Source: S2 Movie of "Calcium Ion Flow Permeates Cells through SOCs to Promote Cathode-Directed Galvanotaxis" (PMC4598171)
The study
The authors built a PDMS chamber (20 mm long, 0.8 mm wide, 0.17 mm high) in which cultured cells are exposed to a direct-current electric field through agar bridges. They film mouse fibroblasts and human prostate cancer PC3 cells and test how cells sense the field.

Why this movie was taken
It is part of the basic description of how PC3 cells behave in the field, without any inhibitor or knockdown. The cells were attached to the chamber one day before and kept at 37°C with 5% CO2 on a digital inverted microscope. No fluorescent marker is described for this recording; the green is the tint of the image, not a reporter. Single panel. A white arrow labelled "EF 5V/cm" points right; by convention this would run from anode to cathode, but the frames do not label the electrodes. Recording was one frame every 6 min for 7 h; the printed label reads 1h in the first frame and 7h in the last, and may count hours rather than exact times. Scale bar 100 µm.

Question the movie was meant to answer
How do PC3 cells move, if at all, during hours in a constant 5 V/cm field, and does their movement have any relation to the field axis?

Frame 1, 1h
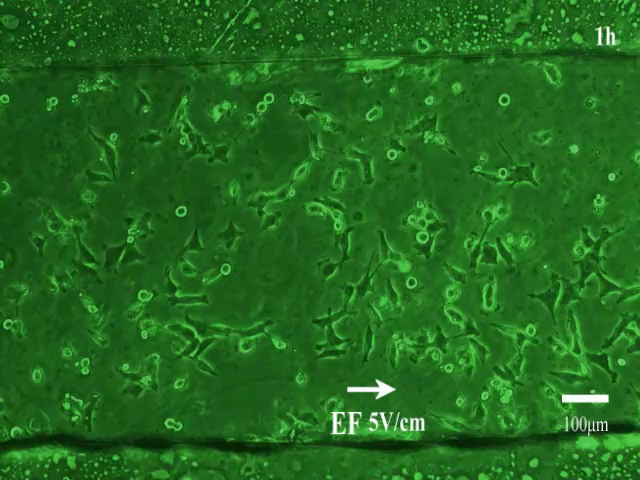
PC3 cells, a line derived from a metastatic human prostate tumour, are crawling cells. Actin polymerisation pushes out a protrusion, integrin adhesions grip the substrate, and myosin contraction pulls the rear forward. Without an external cue, the protruding side is chosen largely at random. A constant 5 V/cm field offers a cue along one axis: a cell 50 µm long would have about 25 mV across it, which could shift membrane potential at its two ends or drag charged surface proteins to one side. Which of these sensors matters is not something this recording can settle; it asks whether movement is biased along the axis at all.

At this point most cells are attached and spread, appearing in phase contrast as flat, dark, spindle-shaped or angular bodies with tapering processes. Their long axes point many ways, with no obvious shared alignment to the field. Many touch in loose chains and clusters, so neighbours may restrain one another. Scattered among them are round, phase-bright cells that are poorly spread; these could be loosely attached, in mitosis or dying. The label reads 1h, so the field may already have been acting, and one still frame cannot reveal direction of travel.

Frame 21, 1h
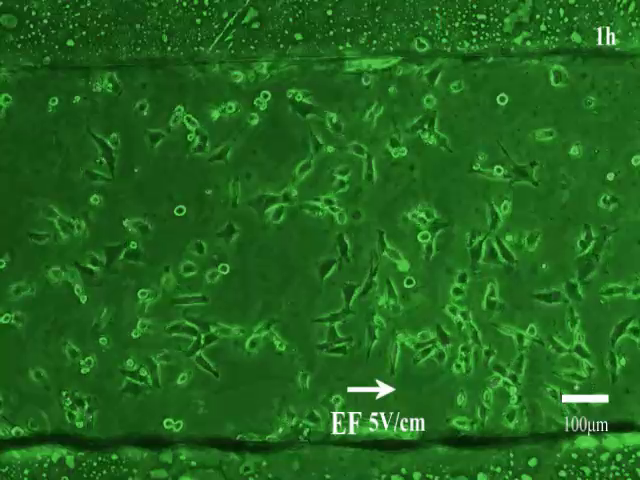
The PC3 cells are reshaping more than they are travelling. Many have pulled in their processes: an angular, multi-armed cell in the crowded downfield region has become a compact spindle along the field axis, its neighbours' long arms have shortened, and an isolated triangular cell has rounded up. The long chain of touching cells has partly come apart, so some contacts were released as the cells contracted. Little changed at first, and most of the remodelling came later in the interval, which lasts about 40 min.

Retraction like this needs adhesions to let go while myosin pulls the cortex inward. The field may be triggering it, for example through calcium entry or Rho signalling, but ordinary protrusion-retraction cycles or stress from the current could look the same. Long axes remain mixed. A small shared displacement has nevertheless begun: cell bodies move about 4 µm downfield on average, and about a third gain more than 5 µm that way against 2% upfield. Retracting upfield arms can shift a body without a new front, so this is not yet proof of crawling. The contraction could be a loss of old polarity before a new front is set, but that is a guess.

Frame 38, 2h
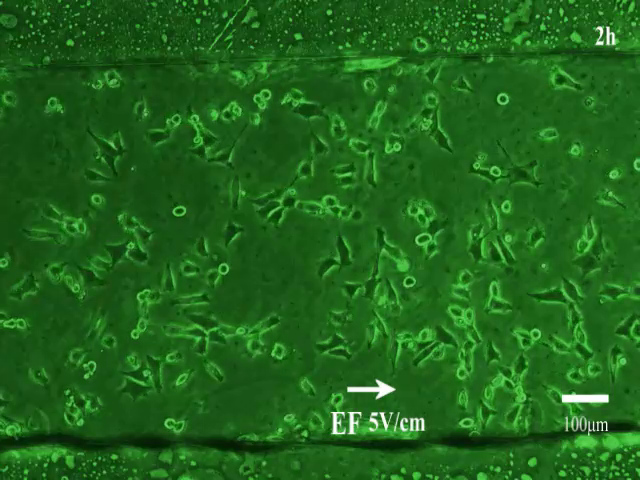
The PC3 cells are now spreading again, which fits the retraction having been a reversible reset rather than lasting damage. Several compact or phase-bright cells have flattened into dark, angular bodies with new points, including ones near the upper chamber wall. This means actin protrusions are finding adhesions that hold. One cell in the upper, upfield part of the channel has kept a long, thin process pointing downfield since the start, with its tip in the same place beside a round cell; it is a persistent attachment, not a fresh front.

Travel is small but has a shared direction. Cell bodies shift about 2.4 µm downfield on average, and 21% gain more than 5 µm that way against 2% upfield; several spread cells sit roughly 10 µm further along the arrow, while others barely moved. The chamber walls stay fixed, so stage drift is not the cause. Some round cells shift downfield too, so passive pushing of loosely held cells cannot be excluded here.

Long axes remain mixed, with some spindles lying across the field. Near the centre, a rounded group has resolved into two short, parallel cells, possibly daughters of a division, though mitosis itself is not resolved.

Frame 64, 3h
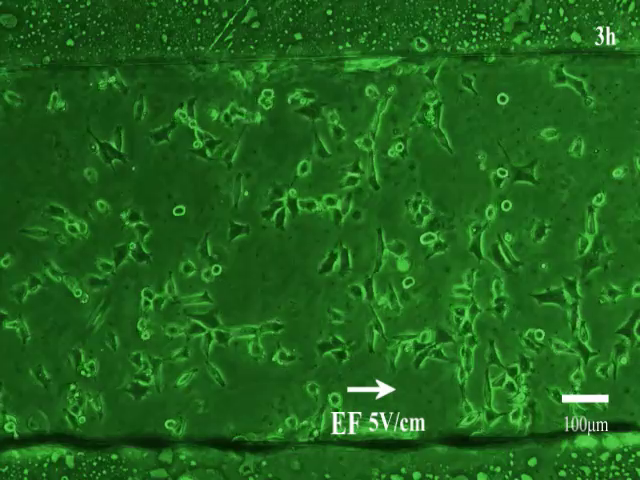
Some PC3 cells are now stretching across the field rather than along it, while the population inches downfield. In the crowded downfield region, a compact angular cell gradually extends into a tall, narrow body, and touching neighbours form a more continuous transverse column. Near the upper wall, separate spindles similarly become a nearly continuous transverse string.

Many migrating cell types tend to lie perpendicular to a field [PMC12193095], a posture that reduces the voltage across the cell body. Here it could come from losing protrusions on the field-facing sides, but cells may simply be following their neighbours. Steep bodies rise from about 41% to 51% of the elongated cells, and other spindles still lie along the field, so alignment is partial.

Travel is slow but one-sided. Cell bodies gain about 3 µm downfield on average; 31% move more than 5 µm that way and only 1% upfield, with no matching bias across the channel. An isolated angular cell upfield of centre gains about 14 µm, while other cells hardly move. Continued spreading and reshaping show that many cells still have working actin and adhesions.

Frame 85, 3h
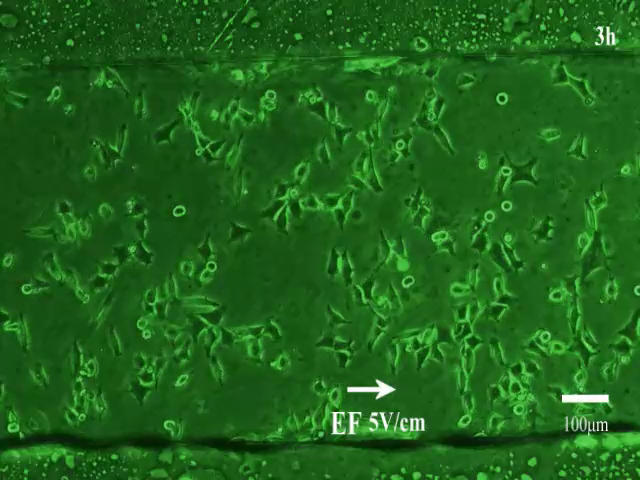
Some PC3 cells are withdrawing protrusions while the population keeps moving slowly downfield. Beside the transverse column at the downfield end, an angular cell gradually shortens its upfield arm, then rounds into a compact, phase-bright body. A spread cell in the upper downfield region and another in the upper upfield region also lose long, thin upfield processes. In the same upper upfield region, the cell with a long downfield-pointing process pulls that in too and straightens into a steep spindle. Adhesions at these tips must have released, with actomyosin probably pulling the processes in. Loss on both sides suits a general withdrawal of field-facing arms, but ordinary tail retraction could explain individual cases.

The transverse arrangement is dynamic. One column persists, but the string near the upper wall is partly breaking up, and a tall cell in the crowded lower region has shortened. Other spindles still lie along the field, so perpendicular alignment remains partial.

The isolated angular cell upfield of centre has hardly moved, but it is not typical this time: cell bodies gain nearly 4 µm downfield on average, and 31% gain more than 5 µm while virtually none moves as far upfield. Where an arm on the upfield side is withdrawn, the body can shift downfield as it retracts.

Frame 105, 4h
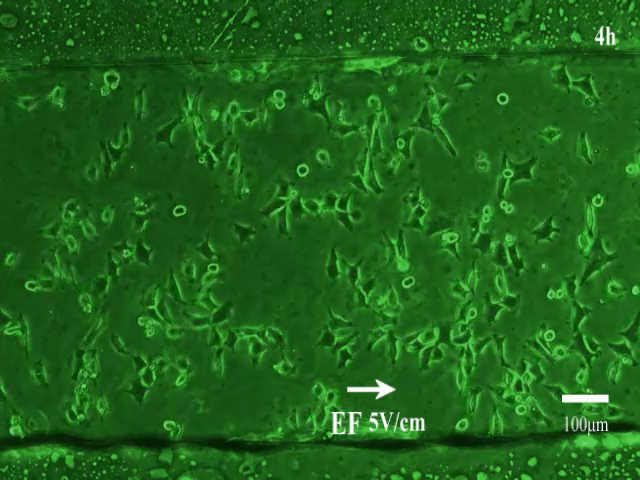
The PC3 cells are advancing slowly downfield while continuing to change shape. The isolated angular cell upfield of centre, which barely moved last time, has gone about 10 µm along the arrow, and a triangular cell in the upper downfield region has narrowed into a spindle across the field while shifting a similar distance. Most nearby round cells stay put, so crawling explains this better than drift. Many spread cells hardly move, but those that do go one way: 28% gain more than 5 µm downfield and virtually none moves as far upfield.

In the lower upfield cluster, a broad spindle along the field gives way to a dark angular body at its downfield end, while a neighbour elongates across the field. Probably protrusions are being redistributed, though overlapping cells hide who moved where.

Other cells leave the crawling state. One beside the central chain rounds up early, and another near the upper wall does so later. At the downfield end, a few round cells now appear as tight pairs, suggesting cytokinesis. Rounding may therefore partly be mitosis rather than field stress, but chromosomes are not visible.

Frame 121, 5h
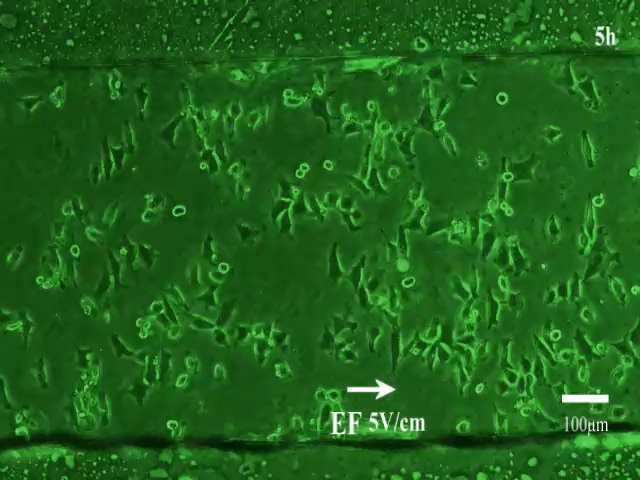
The PC3 cells show their strongest downfield step of the recording so far while narrowing across the field. Cell bodies gain about 5 µm on average in roughly half an hour, near 8 µm/h; 43% gain more than 5 µm and 2% move as far upfield. At the same time steep bodies rise from about 54% to 70% of the elongated cells, so cells can travel along the field while lying across it.

Much of the narrowing comes from withdrawing arms. At the downfield side, an isolated star-shaped cell keeps its arms for most of the interval, then quickly becomes a slim upright body; a dark spindle in the lower centre also now stands across the field. The first cell has no touching neighbours to follow, which strengthens the case for a perpendicular response. Losing the field-facing sides is a plausible route, but the sensor remains unknown.

Nearby, a tight round pair gradually flattens into short, parallel upright cells, supporting the division reading: daughters rebuild adhesions after cytokinesis. A round cell above the central chain also becomes two smaller ones, probably dividing. By contrast, one bright cell turns lumpy and stays so, suggesting blebbing and perhaps death. One member of the transverse column rounds up, interrupting it. The isolated angular cell upfield of centre shifts only about 5 µm.

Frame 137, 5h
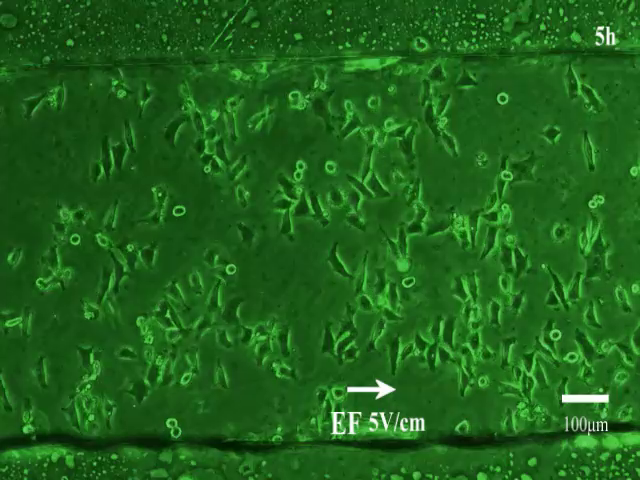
The PC3 cells are now mostly settled across the field, with about two thirds of elongated bodies steep. In the lower upfield region, an isolated round cell gradually re-spreads into a slim upright spindle. In the nearby cluster, a long spindle along the field is lost and several short upright bodies lie side by side. Probably new adhesions hold best at the ends facing across the field, where the voltage difference is small.

The posture is neither universal nor permanent. The formerly star-shaped downfield cell, upright at first, shortens step by step into a compact rounded body within half an hour. Another isolated oblique spindle withdraws its ends into a compact body lying roughly along the field.

Division continues. Near the lower wall, one round cell becomes a tight pair, and above the downfield column another round cell does the same; both are probably dividing.

Travel slows from the previous burst but keeps its direction: cell bodies gain about 3 µm downfield on average, with 24% beyond 5 µm against 2% upfield. The isolated angular cell upfield of centre barely moved this time. One round cell shifted about 15 µm downfield while others stayed fixed, so small shifts of loosely attached cells are weak evidence for crawling.

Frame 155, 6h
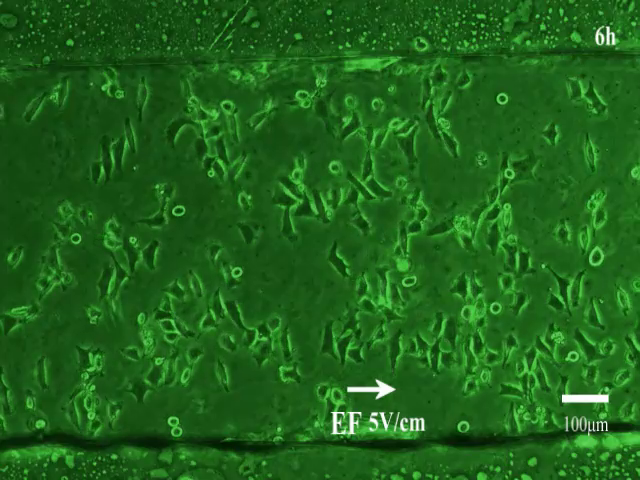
The PC3 cells mostly hold their posture across the field while edging downfield. Three parallel upright spindles in the upper upfield region keep their places and orientation, and an upright cell near the upper wall becomes longer and slimmer. Stable adhesions at the two ends, with few protrusions facing the field, would probably maintain this shape. Oblique pairs persist near the centre, so alignment remains incomplete.

Travel is slow and one-sided. Cell bodies gain about 3 µm downfield on average; 27% gain more than 5 µm and 1% move as far upfield. The isolated angular cell upfield of centre advances only about 5 µm. Two round, poorly attached cells shift about 10–15 µm the same way while others stay fixed, so part of the downfield movement of loosely held cells may be passive pushing.

Cell turnover accounts for the sharpest changes. At the downfield end, a broad, spread cell quickly rounds into a large, smooth body and stays so, perhaps entering mitosis, though no division follows yet. Nearby, a smooth round cell turns lumpy and stays fragmented, suggesting apoptotic blebbing; the cause is unknown.

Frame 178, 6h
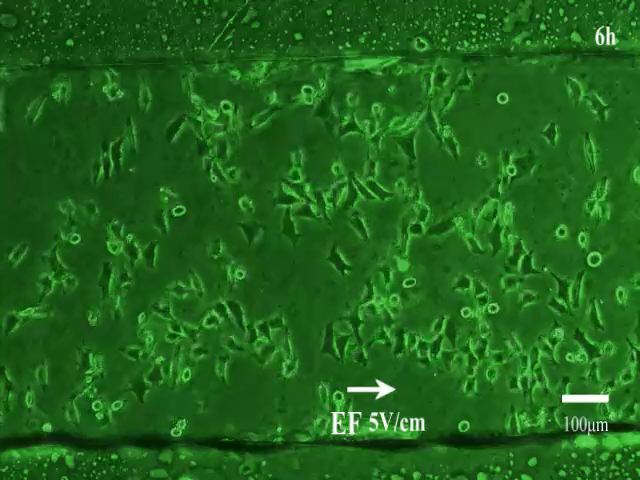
Some PC3 cells continue to lose processes that lie along the field, though the population as a whole is no longer becoming more aligned: about six in ten elongated bodies remain steep. In the upfield half, a cell beside a fixed round cell withdraws its upfield arm and becomes a short upright body, while an arched cell in the upper cluster loses its downfield-reaching arm and straightens into a steep spindle. Losses on both sides suit a perpendicular response better than simple tail retraction. It is incomplete: a branched cell at the downfield end keeps a thin upfield process with its tip in place, presumably because that adhesion still holds, and oblique cells remain near the centre.

Net travel slows but is not lost. Cell bodies gain about 2 µm downfield on average, and 21% gain more than 5 µm while virtually none moves as far upfield. The isolated angular cell upfield of centre moves about 5 µm, and round cells either stay fixed or shift downfield.

Low in the downfield region, a round cell becomes a tight pair that persists, probably a division. The large smooth cell nearby stays undivided, so mitosis is unproven. Above it, an isolated angular cell rounds up only late in the interval; mitosis or detachment could explain this.

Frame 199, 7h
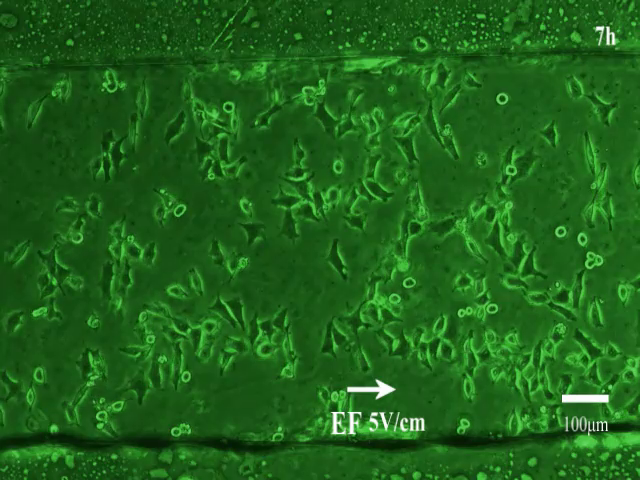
The large round PC3 cell at the downfield end now appears to divide: about an hour and a half after it rounded up, and roughly midway through this interval, it becomes a three-lobed cluster within one or two recorded frames and stays so. This supports mitosis, which earlier notes left unproven. Three lobes suggest a multipolar division, known in aneuploid cancer cells with extra centrosomes, though spindles and chromosomes are not visible. Other round cells form tight pairs, including one near the lower wall, so proliferation continues in the field.

The spread cells keep remodelling. An isolated angular cell near the centre narrows into a steep spindle, and upright downfield cells lengthen. Yet beside the branched cell, which shrinks as its thin upfield process disappears, neighbours stretch into an oblique chain, so contacts probably compete with the field cue.

Travel slows further. Cell bodies gain only about 1.4 µm downfield on average, yet 11% gain more than 5 µm against 1% upfield, so the direction persists as the speed falls. The isolated angular cell upfield of centre shifts about 5 µm. Crowding or the many rounded cells could be slowing movement, but the frames do not separate these.

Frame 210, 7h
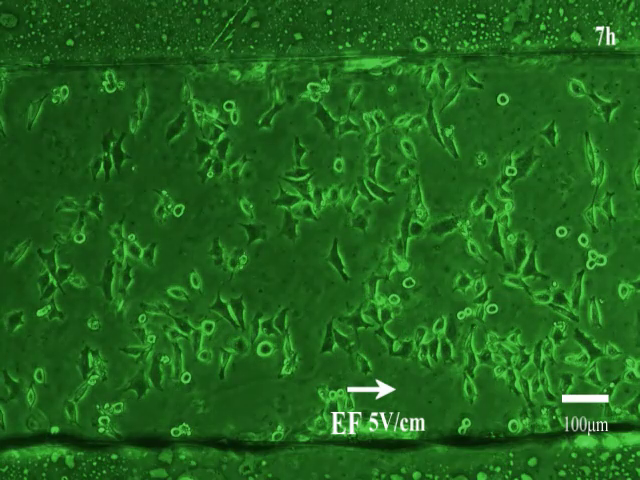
The PC3 cells mostly keep their positions and orientations, while a few leave the spread state. In the upper part of the channel downfield of centre, a dark angular cell becomes a smooth upright oval late in the interval. A spindle beside the lower wall rounds up, and a cell in the lower upfield cluster becomes a large smooth sphere. Cortical actomyosin tension and adhesion release probably drive this. Mitotic entry is plausible, but detachment remains possible.

Near the upper wall at the upfield end, another cell becomes a tight bright pair, probably dividing. The three-lobed cluster persists but none of its lobes re-spreads, so three viable daughters are unproven. The lumpy downfield cell breaks up further, supporting death.

The isolated angular cell upfield of centre barely moves. In these last 20 min or so cell bodies gain under 1 µm on average, still downfield. Many spindles stay steep or upright, but the oblique chain also persists, so alignment remains partial. The slow downfield migration has therefore weakened toward the end rather than reversed; what slows it is not visible.

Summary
PC3 cells crawl by coupling actin protrusion at one side to adhesion and myosin-driven retraction at the other. A field along one axis could bias where protrusions form or survive. In the first 40 min many cells withdrew processes and became compact; within the next half hour several re-spread, so the contraction was at least partly reversible. From the third hour, columns and strings of cells stretched across the field, and by about 4–4.5 h some 70% of elongated bodies were steep, including lone cells that had withdrawn arms. Alignment then eased to a little under 60%, and oblique chains remained.

Through all this the population moved slowly but consistently downfield. Cell bodies advanced about 30 µm on average over the recording, near 4 µm/h, fastest at about 3.5–4 h and slowest at the end. Individuals varied: the isolated angular cell upfield of centre went about 50 µm in uneven steps, while a branched cell in the upper downfield region stayed in place. Round cells formed pairs that probably reflect division, and a few became lumpy and probably died. The field sensor was not visible.

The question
The movie answers this: PC3 cells migrate slowly along the field, in the direction of the arrow and so toward the presumed cathode. Of 57 cell bodies that could be followed throughout, 48 ended more than 10 µm downfield and none ended that far upfield, with no comparable bias across the channel; the chamber walls stayed fixed. The shift is easy to miss because each step is only a few micrometres. Some round cells shift downfield too, so passive pushing may contribute. However, in a companion recording of PC3 cells given the calcium-entry blocker SKF96365 in the field, cells showed almost no net travel after the first hour, which argues against simple flow. A no-field control and field reversal are still lacking.

The second relation to the field axis is a partial shift toward lying across it: steep bodies rose from roughly 45% to 70% before easing.

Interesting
1. Cells travel along the field while lying across it. Perpendicular posture is known in many galvanotaxing cells [PMC12193095], and the SKF96365 cells also became steeper without travelling, so the two responses may be separable. I am confident in the travel, moderately so in the alignment, since bodies were already somewhat steep at the start. Measure angles and tracks with and without the field, reverse it, and image actin and adhesions.

2. Early retraction followed by re-spreading may be a polarity reset, or a stress response to starting the current or to handling. The shape change is fairly clear; its meaning is a guess. Film before and after switch-on with calcium and RhoA reporters, and compare sham current, monitoring temperature and pH.

3. A large downfield cell stayed round for about an hour and a half, then abruptly became a three-lobed cluster, which could be multipolar division from extra centrosomes. I am moderately confident that it divided, but less so that it was multipolar, since blebbing or an adjoining cell could mimic it. Label chromatin, tubulin and centrosomes, follow the daughters, and compare frequencies without the field.

